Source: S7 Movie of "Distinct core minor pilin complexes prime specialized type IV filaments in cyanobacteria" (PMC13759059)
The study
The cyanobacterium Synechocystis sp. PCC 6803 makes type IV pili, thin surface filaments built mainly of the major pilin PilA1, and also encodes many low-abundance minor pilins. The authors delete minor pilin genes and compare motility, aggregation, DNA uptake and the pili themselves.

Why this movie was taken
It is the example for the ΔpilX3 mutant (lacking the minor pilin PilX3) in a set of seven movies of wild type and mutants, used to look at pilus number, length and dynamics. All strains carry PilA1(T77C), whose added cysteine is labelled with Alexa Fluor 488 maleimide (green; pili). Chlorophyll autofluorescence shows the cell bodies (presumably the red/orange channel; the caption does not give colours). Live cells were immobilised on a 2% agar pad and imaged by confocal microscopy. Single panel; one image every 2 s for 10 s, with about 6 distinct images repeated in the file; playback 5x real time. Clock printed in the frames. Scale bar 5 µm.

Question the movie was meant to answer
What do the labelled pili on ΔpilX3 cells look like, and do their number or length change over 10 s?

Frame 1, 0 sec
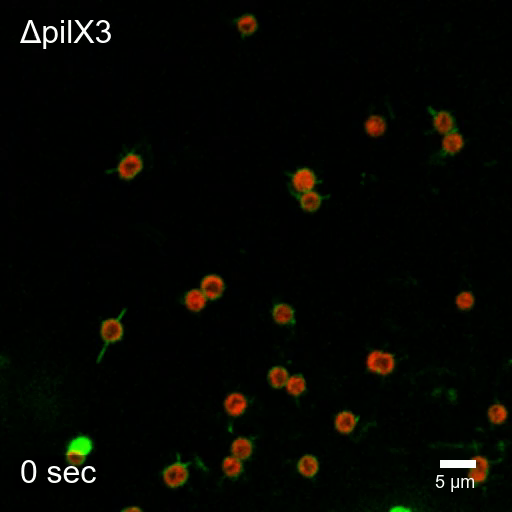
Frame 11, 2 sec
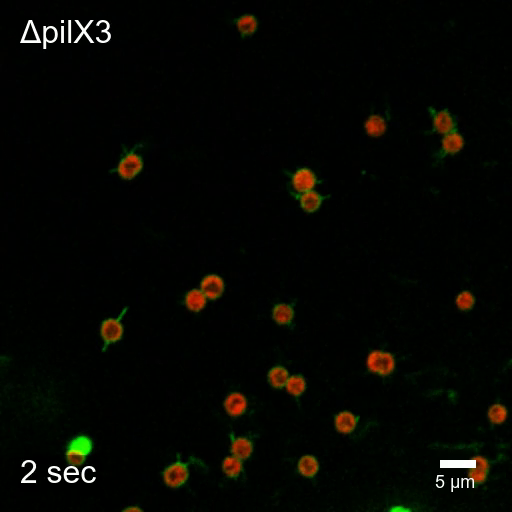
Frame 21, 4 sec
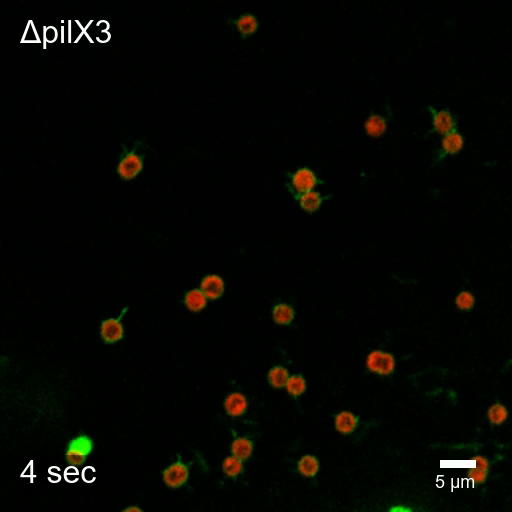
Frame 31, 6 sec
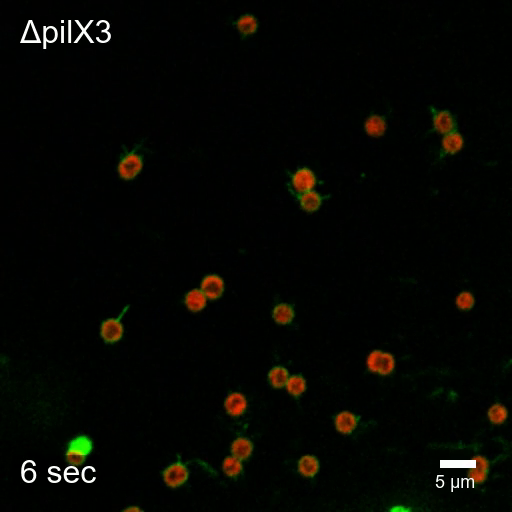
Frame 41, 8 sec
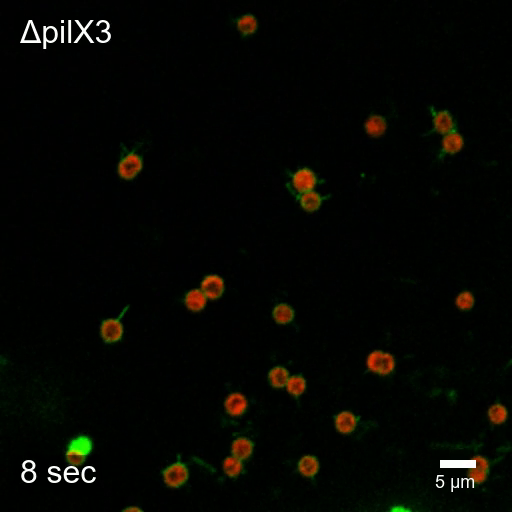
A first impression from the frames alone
One cell probably retracts one pilus while its opposite pilus stays out and perhaps lengthens. Seen: one pilus goes from about 3.3 µm (0 s) to 1.65 µm (2 s) to a bump of at most 0.4 µm (4 s) along one line. The opposite pilus goes from about 1.9 to 2.8 µm by 10 s in steps of about 0.3 µm, with no reversal, and the cell body does not move. Established: PilT1 drives retraction and PilB1 drives extension. Inference: motors engage each machine separately, so opposite states can coexist in one small round cell without PilX3. Tilt or straightening could explain the outward steps, which are close to the resolution limit. The notes report a similar cell in the wild-type movie, so this is probably not a mutant effect.

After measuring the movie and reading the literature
One pilus withdraws while its opposite neighbour persists
On one round cyanobacterial cell, one thin surface filament disappears along its own line within four seconds while the filament on the opposite side stays out and looks about 0.9 micrometre longer after ten seconds, which fits two filaments behaving independently, although the lengthening may only be a change of tilt.

Not testable here: true three-dimensional length, the motor at each base, and dependence on PilT1. One test that could be run, whether signal grows with length, came out against growth of the upper pilus after 2 s.

Synechocystis carries type IV pili around a spherical cell, each built and withdrawn at its own base. The question is whether pili on one cell act together. The chosen ΔpilX3 cell has two on nearly opposite sides, and the pixels bear out the first reader's description.

Seen: the lower pilus goes from 3.3 to 1.6 µm in 2 s and to the rim by 4 s along one line. The upper one goes from 1.9 to 2.75 µm over 10 s at constant angle, with a 0.07 µm dip at 8 s. Cell and field stay put to a fraction of a pixel, and the six images are distinct. Bleaching is about 10%. Two bright steady pili vary far less than this gain, though faint ones vary more.

Inferred: the lower pilus retracted. At 2 s the remaining half is as bright and sharp-tipped as before, unlike a pilus leaving the focal plane. Extension of the upper pilus is about even odds at best. Its total signal rises at first, then stays flat from 2 to 10 s while length rises 29%, which favours tilt, straightening or growth from dimmer subunits. The rate, about 0.1 µm/s, is far below the 1.6 µm/s published for a warm-living relative. One ΔpilX1 pilus does lengthen with proportional signal.

Different fates on one cell are not special to ΔpilX3: by inspection they occur in 4 cells in 3 of 6 movies. A WT cell loses its left pilus while the right one reads 3.16 to 3.51 µm, but the left dims before it shortens and the right gains only 2% signal, so tilt is a serious rival there. Two ΔpilX2 cells lose some pili and keep others; persistence was judged by eye, and the tracker fails on one faint persisting pilus. The automated survey flags 5 of 42 cells with loss and gain, too noisily for a rate.

The source paper scores change in pilus number and attributes dynamics mainly to retraction, while noting preserved extension and retraction. Fig 3 itself was unavailable. Mutually exclusive motors are accepted, and labelled cyanobacterial pili extending and retracting are published in PMC9090330. What is left is an example in a round cell, and the remark that counting pili misses length changes.

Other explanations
1. Upper pilus straightens or tilts into plane with constant true length, about 40%. For: total signal flat from 2 to 10 s while projected length rises 29%; WT right pilus lengthens 11% with total up only 2% (22221 to 22653). Against: constant angle, sharp tip throughout, total rises from 0 to 2 s.
2. Upper pilus is a bundle whose filaments slide or extend separately, about 15%. For: uneven signal along the shaft. Filament number is below the resolution. Not tested.
3. Lower pilus tilts out of plane, about 13%. For: single plane; the WT left pilus dims before vanishing. Against: here the shaft at 2 s is not dimmed or blurred.
4. Lower pilus breaks, about 7%. Against: two successive breaks along one line needed; no fragment seen nearby, though it could leave the plane.
5. Drift, bleaching or spliced images: excluded as the cause.
6. ΔpilX3 effect: not supported; a WT cell and ΔpilX2 cells show different fates too. Rates between strains were not compared.

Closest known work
Nearest opened: PMC9090330 (passages), Nakane et al. 2022, Thermosynechococcus vulcanus: cysteine-PilA1 maleimide labelling, direct observation of pilus extension (1.6 µm/s) and retraction (2.3 µm/s), and asymmetric activation within one pole. Same method and phylum; differs in rod shape and 45°C; no joint scoring of opposite states in the passages read.
PMC12288463 (passages), review: PilB and PilT are mutually exclusive motors; Synechocystis activates T4P on one side with localised PilB. Gives the principle, no such cell.
PMC9815625 (passages): labelled V. cholerae MSHA pili; extension and retraction motors described as generally functionally independent.
Not read: Nakane and Nishizaka 2017 (cited); Skerker and Berg 2001 (PMC34901 unavailable), which from memory reports pili moving independently, a lead only.
Left as new: only the example in a spherical cell and the remark that a number-based score misses length changes.

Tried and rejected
Automated angular survey of isolated cells: 95 protrusions on 42 cells, with 19 losses and 16 gains, 5 cells with both and 9 with loss plus steady. Rejected as a rate because crowded, floating or flickering pili give false calls (WT 408,92 at 297° reads 1.9, 0.9, 1.1, 1.9, 1.0, 1.1 µm). It also excluded the WT and one ΔpilX2 example used here, which were picked by eye.
ΔpilX1 (150,188), flagged as both, lengthens at one site (0.38 to 1.25 µm, total 542 to 1857), but the 'loss' is a faint spot separate from the cell, so it is not counted as opposite states.
ΔpilA7-8 (142,48) and (267,256) were unsuitable as steady controls: too faint, and the first tracker reading falls to 0 at 10 s.
The bright patch in the upper shaft does not separate sliding from tilt (its ratio to tip distance is also about constant). Recycling of retracted subunits into the other pilus was not tested.

